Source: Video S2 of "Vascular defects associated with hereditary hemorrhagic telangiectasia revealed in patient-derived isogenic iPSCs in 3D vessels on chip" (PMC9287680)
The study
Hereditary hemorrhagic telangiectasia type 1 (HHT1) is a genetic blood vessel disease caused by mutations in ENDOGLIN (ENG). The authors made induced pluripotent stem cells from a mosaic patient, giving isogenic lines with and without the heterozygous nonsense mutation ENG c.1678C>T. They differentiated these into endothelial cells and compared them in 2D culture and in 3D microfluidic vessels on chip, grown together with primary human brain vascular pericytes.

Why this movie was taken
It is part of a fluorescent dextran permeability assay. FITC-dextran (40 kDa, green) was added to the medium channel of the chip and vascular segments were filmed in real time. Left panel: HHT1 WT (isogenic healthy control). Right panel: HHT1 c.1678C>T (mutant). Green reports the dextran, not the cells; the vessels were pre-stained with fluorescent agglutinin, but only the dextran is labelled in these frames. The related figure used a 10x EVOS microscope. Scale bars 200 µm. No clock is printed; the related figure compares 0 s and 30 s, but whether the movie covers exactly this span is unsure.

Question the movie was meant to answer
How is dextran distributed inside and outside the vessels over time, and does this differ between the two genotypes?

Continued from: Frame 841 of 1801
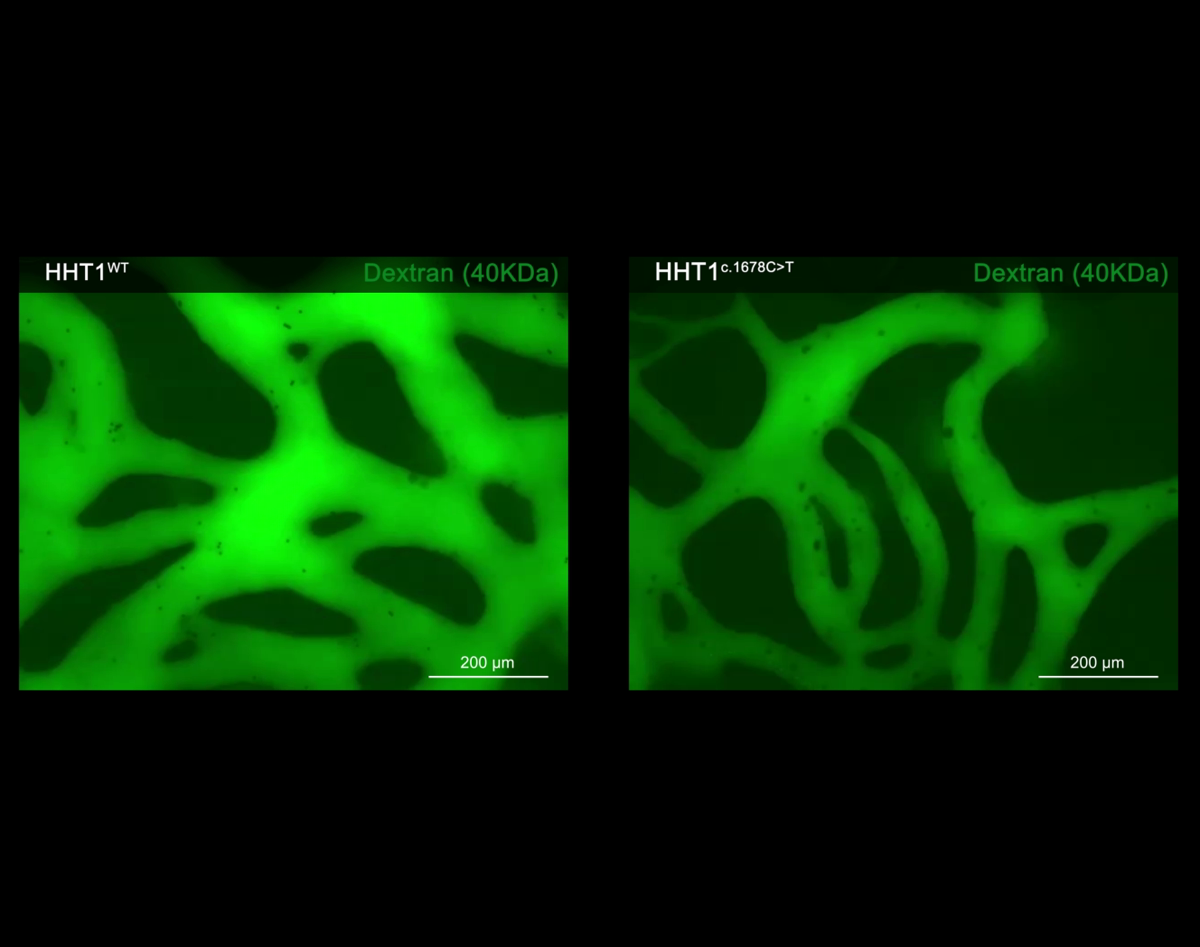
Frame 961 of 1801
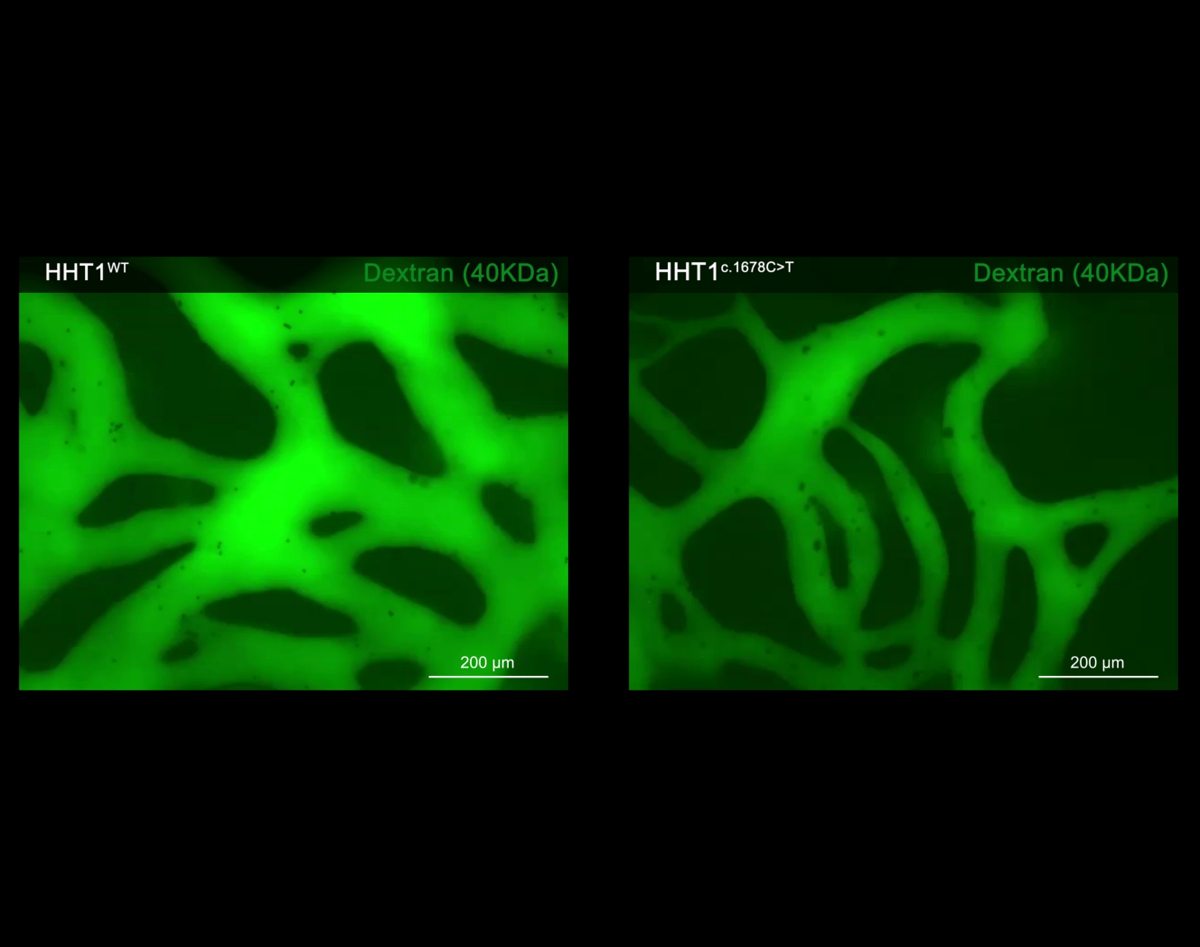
Medium is also moving through the mutant network. A small speck drifts along its lower vessel, turns at a corner beside a small matrix island and enters the next vessel, covering about 175 µm, or roughly 90 µm/s if the movie spans 30 s. Its speed is close to that of the speck in the wide control trunk, so both networks are perfused while the barrier is tested. The control lumens now gain under 2%. The mutant's hazes each gain about 2% beside lumens that do not brighten.

The time window limits which escape route the assay can test. Tracer can cross endothelium between cells, through junctional gaps, or through them in vesicles. In other endothelia, vesicular transport of dextran generally takes minutes, so growth of the haze within perhaps 16 s would fit open gaps between cells better than transcytosis.

Mostly intact walls in the mutant would be plausible, because the cells probably retain one working ENG copy. HHT lesions in patients are focal, and an additional somatic mutation or local inflammation has been proposed as the trigger [PMC8396348]. This movie cannot test that explanation.

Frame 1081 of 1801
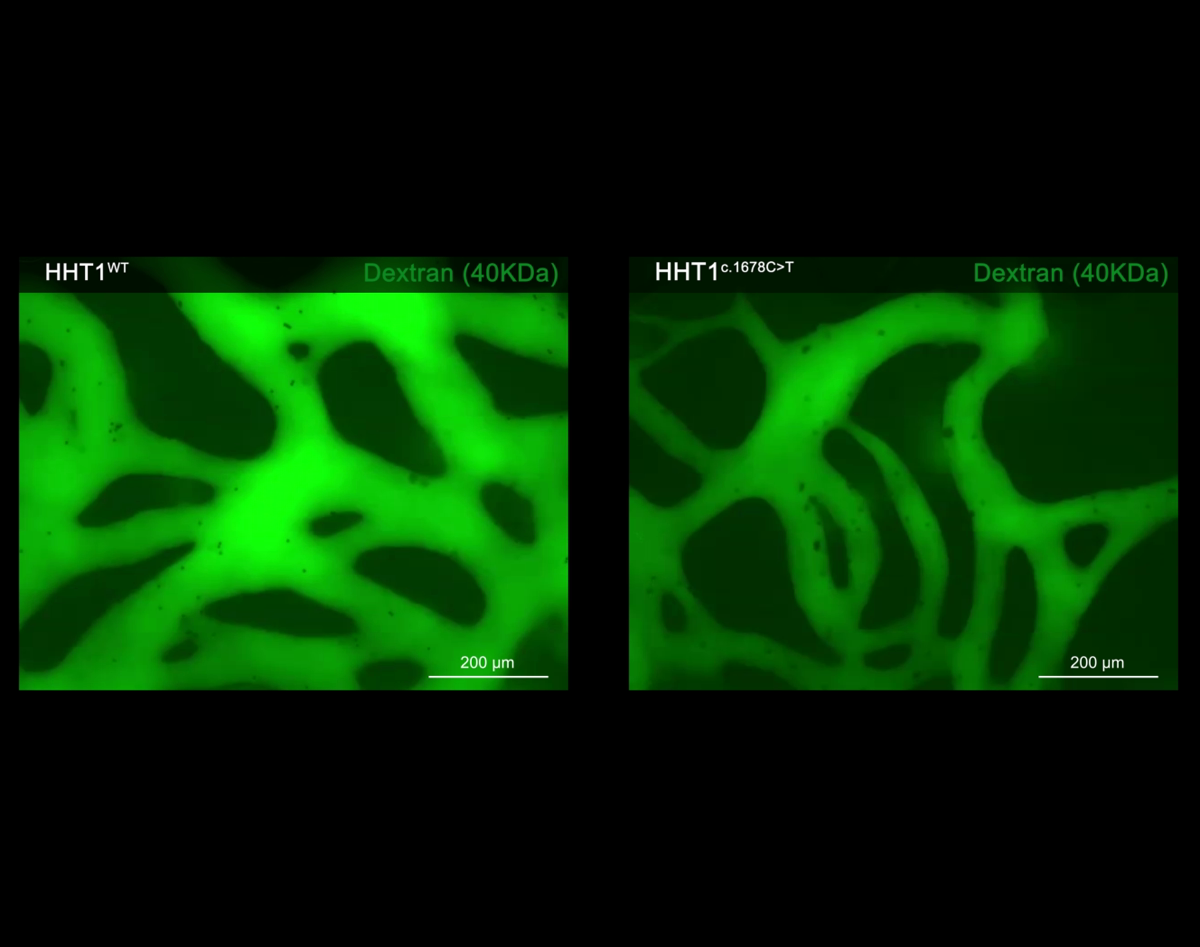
Flow in the mutant shows again: the speck continues along its vessel for about 125 µm and leaves the field within the first part of this interval, at roughly 170 µm/s if the movie spans 30 s. The mutant's branch haze gains about 1% close to the wall and slightly more further out, while the bend haze nearly stops growing. In the control, the narrow tapered tip of the matrix island between two wide branches lightens by about 1%, in step with the lumens beside it.

That contrast is the useful test. Light scattered from a vessel should rise and fall with the vessel, as the control tip does; the mutant's branch haze has climbed for many seconds beside a lumen that has stayed level. Tracer escaping into the gel explains this better than an out-of-focus lumen. A constant leak should also slow as it grows, because diffusion carries tracer away nearly as fast as it arrives. For 40 kDa dextran, a halo about 50 µm wide would probably settle within about a minute, which fits the slackening at the bend.

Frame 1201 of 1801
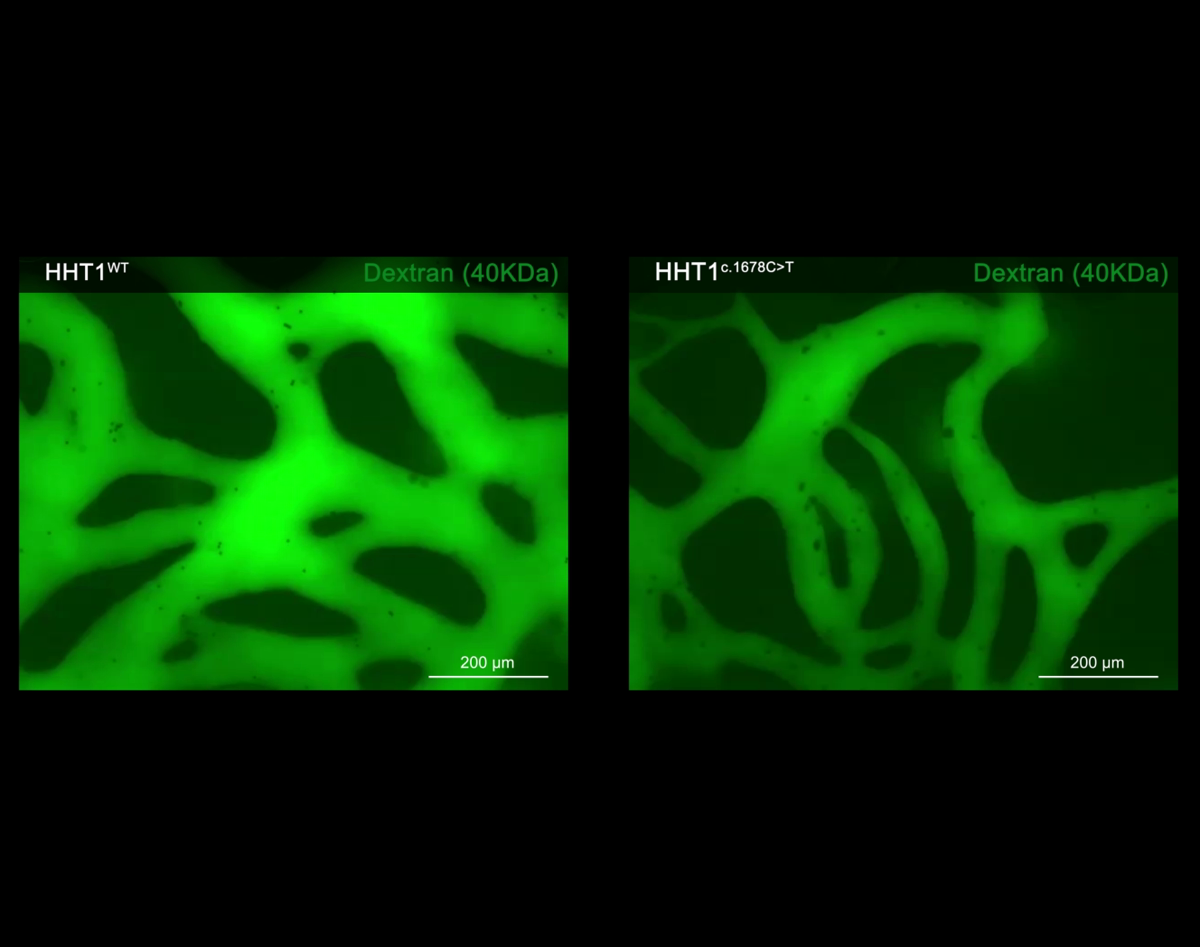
The mutant's branch haze keeps spreading slowly: it gains about 1% at the wall and its outer edge advances a few micrometres into the avascular gap, though the adjoining lumen dims very slightly. The bend haze holds its level. If the movie spans 30 s, about 20 s have passed. The control lumens have nearly finished filling, gaining under 1%, and its small islands lighten by about 1% or less.

Network shape affects how a leak would appear. The control's small islands are bordered closely by endothelium on all sides, so each patch of matrix would receive tracer, and scattered light, from much nearby wall. The mutant's larger avascular gaps would dilute the same leak into more gel. Equal permeability would therefore tend to brighten the control islands sooner, so their lightening alone does not show a leakier control wall. The fairer comparison is close to the vessel walls: the mutant's small enclosed loops stay dark, and only its two hazes stand out. Both barriers thus still appear largely intact, with local exceptions in the mutant.

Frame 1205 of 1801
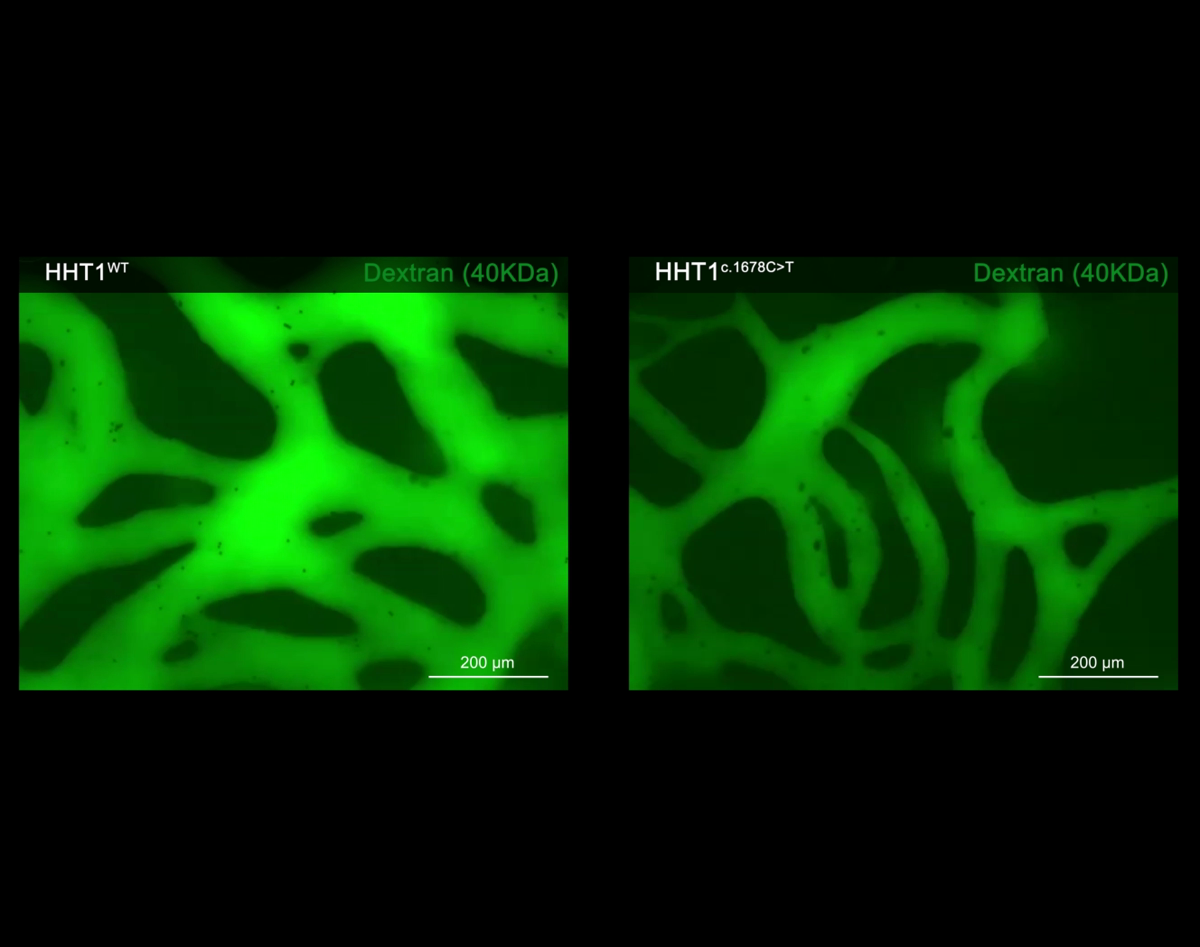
Neither endothelial network visibly changes. This interval is only four frames, under a tenth of a second if the movie spans 30 s, so it is too short to test the barrier: free 40 kDa dextran would diffuse just a few micrometres, and passage through junctions would add almost nothing to the matrix. The unchanged dark islands and the mutant's unchanged haze therefore add no evidence for or against an effect of reduced endoglin.

The dark bodies over the control lumens keep their exact positions and spacing. At the speed estimated from the earlier drifting speck, anything carried freely in the medium would have moved several micrometres, which should just be detectable here. That fits these bodies being attached at the vessel wall or lying outside the stream, although flow may differ between branches or may have slowed since the speck passed.

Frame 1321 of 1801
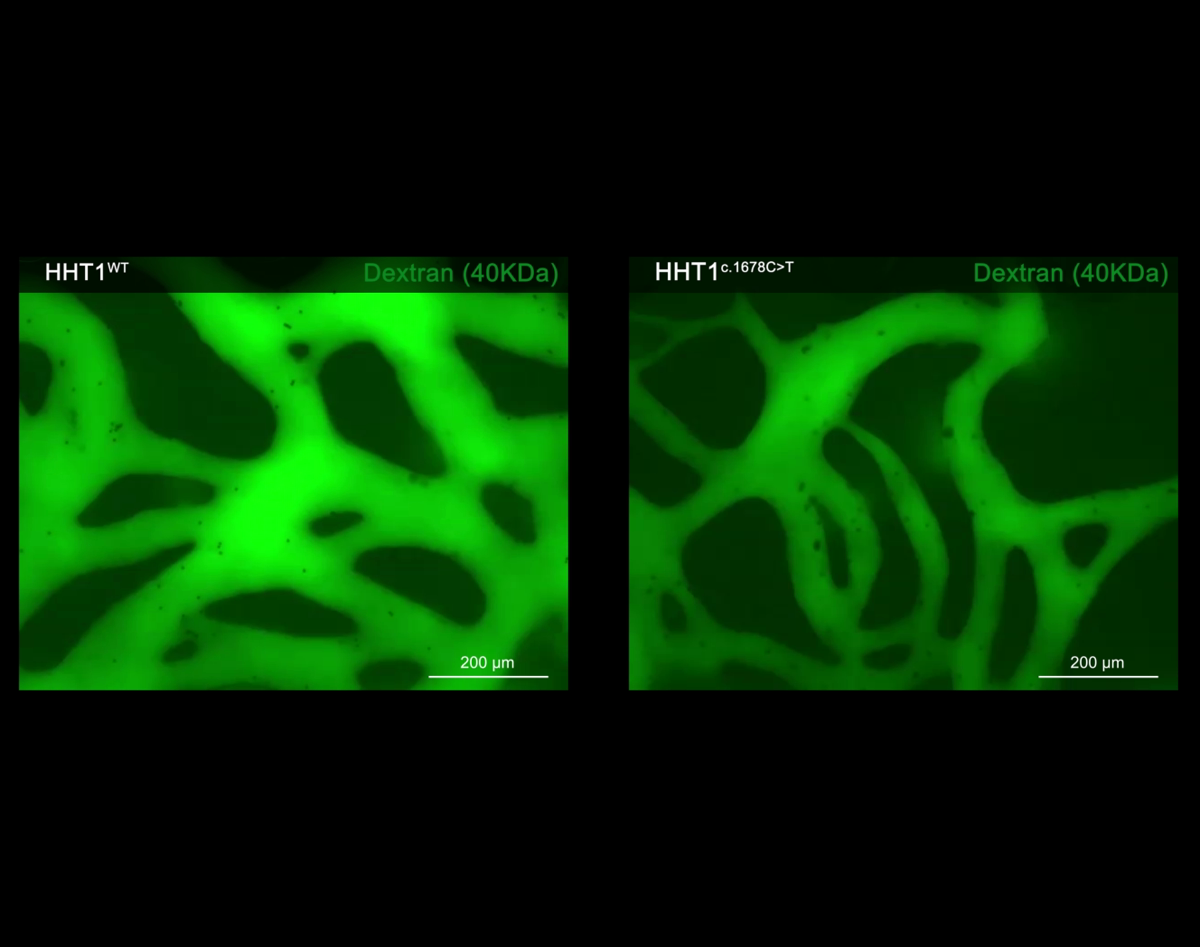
The control network is almost fully loaded: its lumens gain under 1%, and the lighter end of one small island gains about 2%. That end rose later than the branches around it, so slow leakage there is possible, although a deeper lumen filling late would look similar. In the mutant the branch haze gains about 1%, while its lumen loses about 1%, and the bend haze stays level. If the movie spans 30 s, about 22 s have passed.

The walls may face bulk fluid loss as well as diffusion. If lumen pressure exceeds that of the gel, fluid pushed through open junctions would carry dextran outward as an advancing plume, skewed along the direction of interstitial flow. Neither network shows so fast a front; the mutant's haze creeps outward gradually and fades smoothly, as diffusion from a small source would. The pressure here is unknown, and slow filtration could contribute.

The clustered dark bodies near the tapered tip of a control matrix island also hold their arrangement. At the earlier speck's speed, free particles would have moved more than 100 µm in this interval, so these are held in place or outside the stream, unless local flow is much slower.

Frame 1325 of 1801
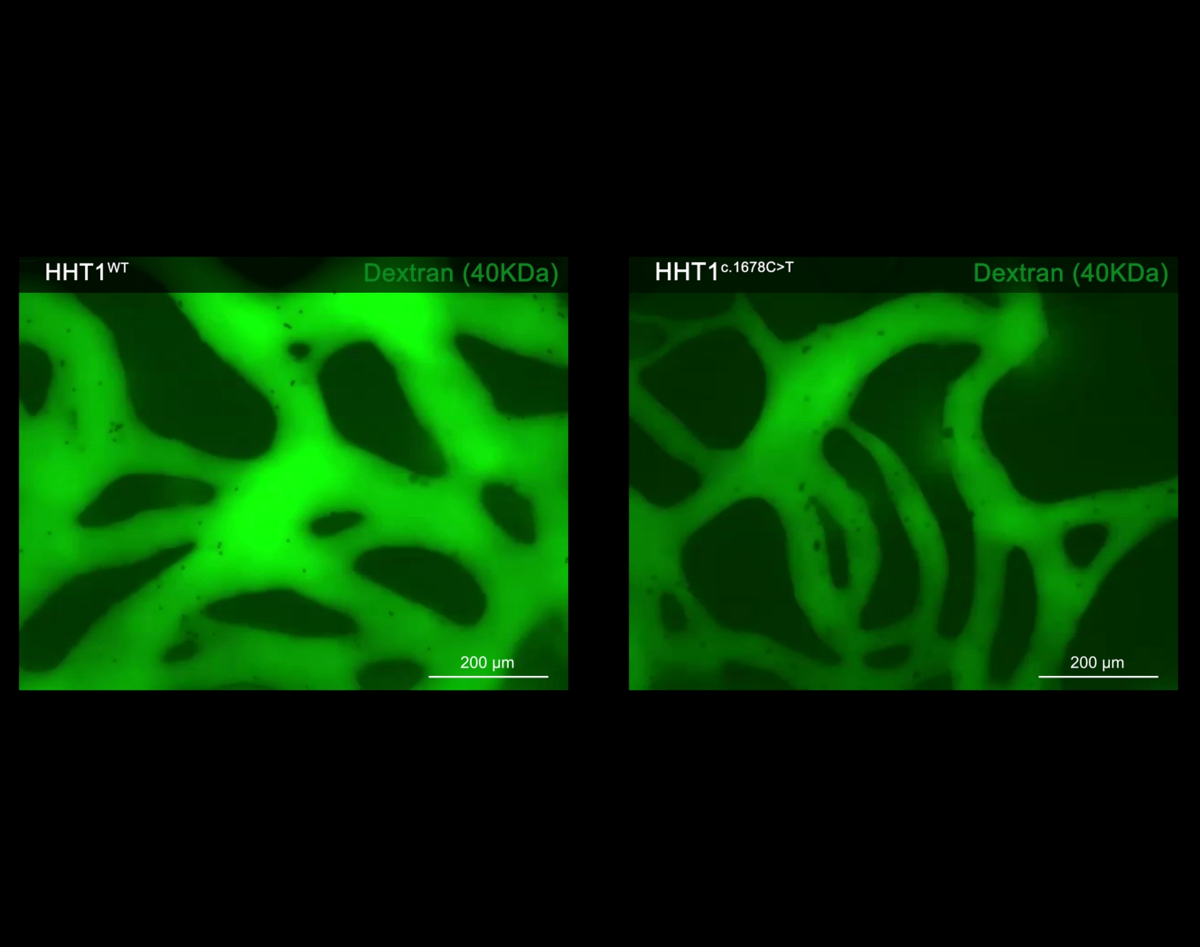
Neither endothelial network visibly changes over these four frames, well under a tenth of a second if the movie spans 30 s. Dextran stays in the lumens and the mutant's haze keeps its extent, but the interval is too brief to test the barrier in either genotype.

The dark bodies in the mutant also stay fixed, including those along its slender curved branch and a larger one, about 20 µm across, at the wall beside the haze. An unlabelled, transparent cell outside a vessel would hardly dim the tracer signal, so the bodies that look dark over lumens more likely displace dextran from inside, as rounded or dying cells stuck to the wall might, or else absorb or scatter light. This makes my earlier alternative of ordinary cells lying above or below the vessels less likely. Whether the larger body marks a damaged, leaky patch of endothelium is only a guess; its closeness to the haze could be coincidence.

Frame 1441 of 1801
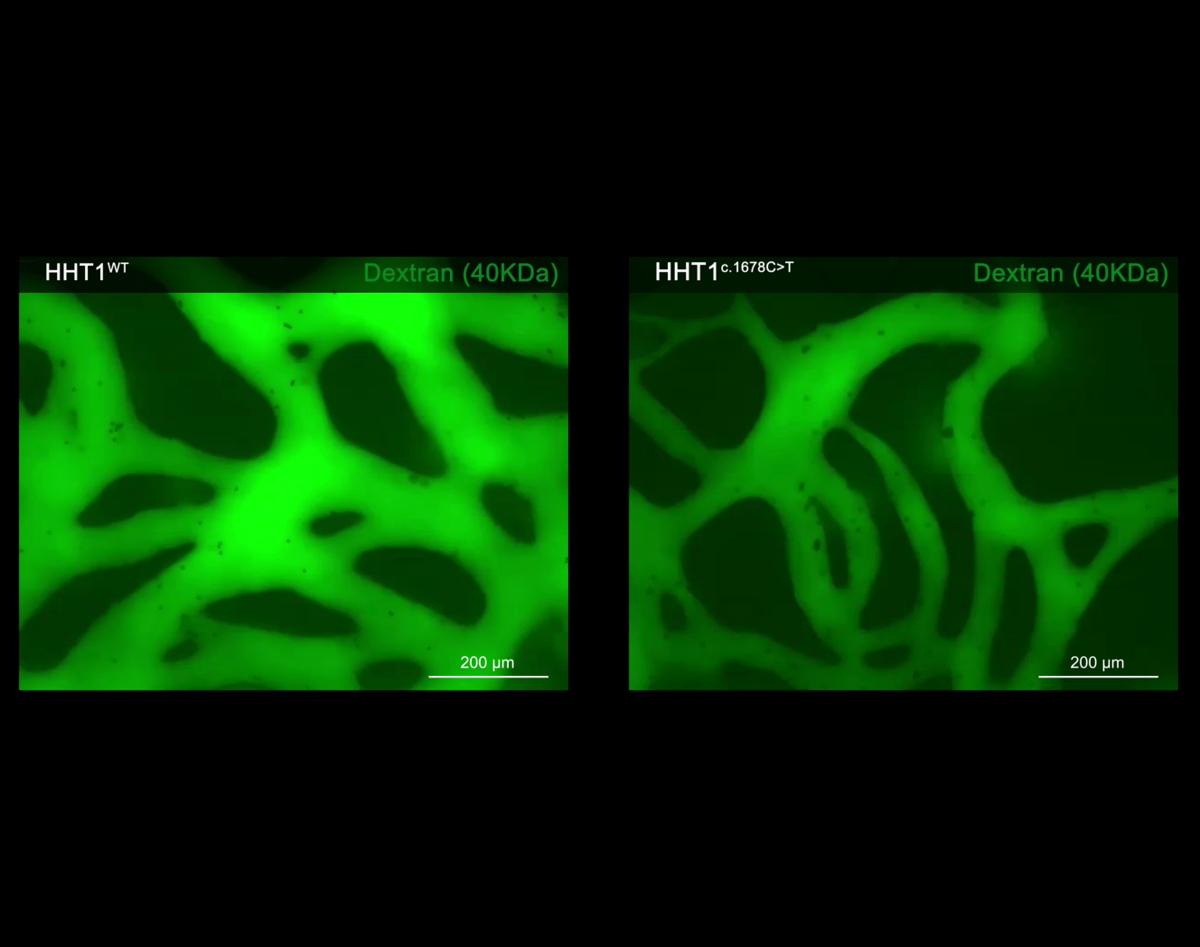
The mutant's main lumens begin to dim, by about 1–2%, while the haze beside the branch holds or edges upward, so haze and lumen are moving in opposite directions. Dilution of the passing medium, bleaching or a slight focus change could each explain the dimming; leakage from two small sites need not. The bend haze is level, most matrix stays dark, and the control lumens gain under 1%. If the movie spans 30 s, about 24 s have passed.

Endothelial junctions are not static. In other endothelia, VE-cadherin contacts remodel continually, and small gaps can open and reseal over minutes, more often when the cells are inflamed or pulled by actomyosin tension. A sizeable gap opening here should release a new puff of tracer beside the wall, and none appears away from the existing hazes. That argues against frequent large openings, but so short a window would miss rare ones, and small ones would release too little to see.

Lumen brightness cannot settle the matter in the control's widest junction, where the signal is saturated and a modest loss or gain of dextran would be hidden.

